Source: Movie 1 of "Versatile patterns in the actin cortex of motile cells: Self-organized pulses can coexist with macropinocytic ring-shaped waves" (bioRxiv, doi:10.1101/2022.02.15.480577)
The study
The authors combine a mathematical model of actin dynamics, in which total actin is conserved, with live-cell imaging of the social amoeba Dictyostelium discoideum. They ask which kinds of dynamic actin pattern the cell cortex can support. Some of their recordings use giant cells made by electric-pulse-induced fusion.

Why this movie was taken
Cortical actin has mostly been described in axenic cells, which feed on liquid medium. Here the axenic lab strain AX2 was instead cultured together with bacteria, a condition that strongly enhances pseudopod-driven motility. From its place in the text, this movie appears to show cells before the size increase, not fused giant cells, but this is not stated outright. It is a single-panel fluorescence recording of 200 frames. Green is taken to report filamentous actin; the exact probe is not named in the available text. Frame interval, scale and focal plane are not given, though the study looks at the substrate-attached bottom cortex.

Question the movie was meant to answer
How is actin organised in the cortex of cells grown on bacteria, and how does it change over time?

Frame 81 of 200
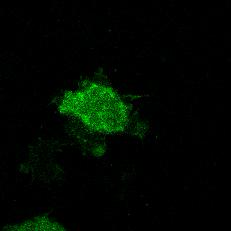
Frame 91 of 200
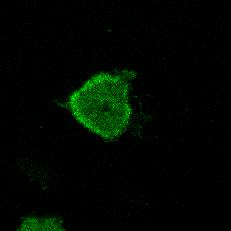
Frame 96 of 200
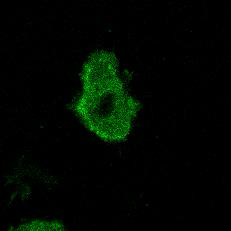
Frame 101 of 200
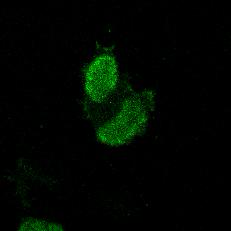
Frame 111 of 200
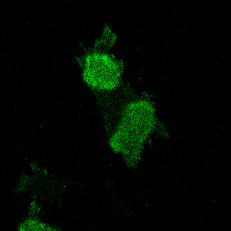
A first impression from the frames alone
A filled patch turns into a rimmed patch, nucleates a hole, then breaks before becoming a ring wave. Frames: the zone is fairly even at 86 and has an enriched rim with a thinner interior at 91. It has a small dark hole at 91 that is a clear oval by 96–97, and by 101 the zone is two separate pieces. This looks like a failed ring: the interior clears as in a ring-shaped wave, but the annulus is cut before a closed ring can travel. The hole's inner edge is not visibly enriched. Inference: the bacteria-grown cortex may lie near the boundary between a stationary-patch regime and a ring-wave regime, with ring closure prevented by limited area or actin. A vacuole or local lifting is less likely because the hole opens into dim cortex that stays in place.

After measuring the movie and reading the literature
Spreading actin patch hollows out, then splits
In one event, an actin-rich patch covering most of the underside of an amoeba cleared in the middle to make a closed ring for seven or eight frames, then opened on one side and then the other, leaving two patches; the hollowing, the sideways opening and the splitting of such patches are each already described.

What could not be tested comes first: the movie has only an actin channel, so neither the signalling state of the hole nor its contact with the glass can be known. The shape change is seen; its cause is inferred.

In one bacteria-grown Dictyostelium cell, an actin-rich patch spreads, hollows and divides. By frames 90-92 it covers 68-82% of the cell's footprint and has a brighter border. A hole becomes enclosed around frame 90 and grows from 24 to 359 pixels by frame 97; the darkest interior point falls to 15% of rim brightness, where the other tracked patches never go below 56%. It survives every threshold tried. It has no bright inner edge, unlike the published profile of a mature wave band, and its floor matches the dim cortex that later separates the pieces.

This was not a ring that failed to close. The ring was closed for seven or eight frames. Its lower-left side then faded, leaving a horseshoe by frame 98, and the opposite side faded over frames 98 to 101. Nothing here shows that the cortex lies near a boundary between dynamic regimes. In Movie 3, both followed patches in a giant cell hollow in the same way and become full rings. Limited room may explain why this ring did not travel. It does not explain the hole: a later patch in this cell covered as much of the footprint, with a larger area, and notched from the edge instead.

Hollowing preceded 1 of 3 clear splits in Movie 1. The hole opened near the deepest point of an unusually wide patch, but one of the two Movie 3 holes opened off-centre, so a rule linking width to hollowing is unsupported for now.

The source paper covers part of this. Fig. S5 shows this same cell as a "meandering and splitting actin wave"; its first two panels match frames 81 and 101, skipping the hole. The text calls these waves ring-shaped and treats them as frustrated macropinocytic cups.

The biology was in print earlier. PMC3199247 describes actin territories that expand, lose actin centrally to form a toroid, then open sideways into a horseshoe as PTEN enters from the edge, and reports waves splitting in two. Those cells were recovering from latrunculin. What remains is a second break that yields two similar pieces, seen once. A lifted membrane or vacuole is unlikely but not excluded. The observation is real and ordinary.

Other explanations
1. Local lifting, vacuole or macropinosome below the focal plane: about 0.1. Decisive test (contact or membrane channel) not available. For: confocal plane near the bottom. Against: floor equals later dim cortex, hole merges continuously with it and does not refill as a round object.
2. Cortex near a stationary-patch/ring-wave boundary, or closure limited by total actin: about 0.07 as the specific cause. Model not run. For: source model conserves actin. Against: the ring did close; Movie 3 cells from the same growth condition form full rings. Summed signal is roughly flat (301-339 thousand units, f90-101), but one plane of Lifeact cannot test actin limitation.
3. Two separate cells or patches parting: below 0.03. Against: single patch at f81-98 and one cell outline in Fig. S5.
4. Imaging artefact: below 0.02. Against: within-frame contrast over eight frames.

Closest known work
PMC3199247 (opened): nearest. Same: wave territory expands over the attached membrane, actin declines centrally (toroid), the toroid opens laterally into a horseshoe; waves split in two and fuse. Different: cells recovering from latrunculin A, LimE probe, PTEN imaged. Left over here: the second, opposite break that turns the horseshoe into two similar pieces, in one bacteria-grown cell.
PMC2851664 (opened): waves split, fuse and change direction; no hole in passages read.
PMC5154761 (opened): Ax2 macropinocytic cups split by several routes (62% of new cups, n = 152); basal waves encompass the basal surface and carry SCAR rings; no toroid-to-split sequence in passages read.
PMC7616836 (opened): review; cups split, fuse and fade.
PMC7614961, PMC2907310, PMC3669376: seen only as search openings, not opened.
Gerhardt et al. 2014 (cited in PMC5154761): a lead only, not found by search.

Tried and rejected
- Noise or threshold artefact: rejected.
- Second hole event in Movie 1: only 13-25 px specks (f18, 28, 73, 77, 168).
- "Patch nearly fills the cell": my earlier wording, narrowed after measuring 68-82%.
- Coverage or area as the trigger: came out against (f168-172).
- Strict deepest-point rule: came out against in Movie 3 patch B.
- Inner-edge actin peak as in the published wave profile (Fig. 3b): not seen in f93-97, a real difference from a mature travelling band.
- Actin limitation: summed signal not a test.
- Movie 2 thresholded holes: unreliable, patches touch neighbours.

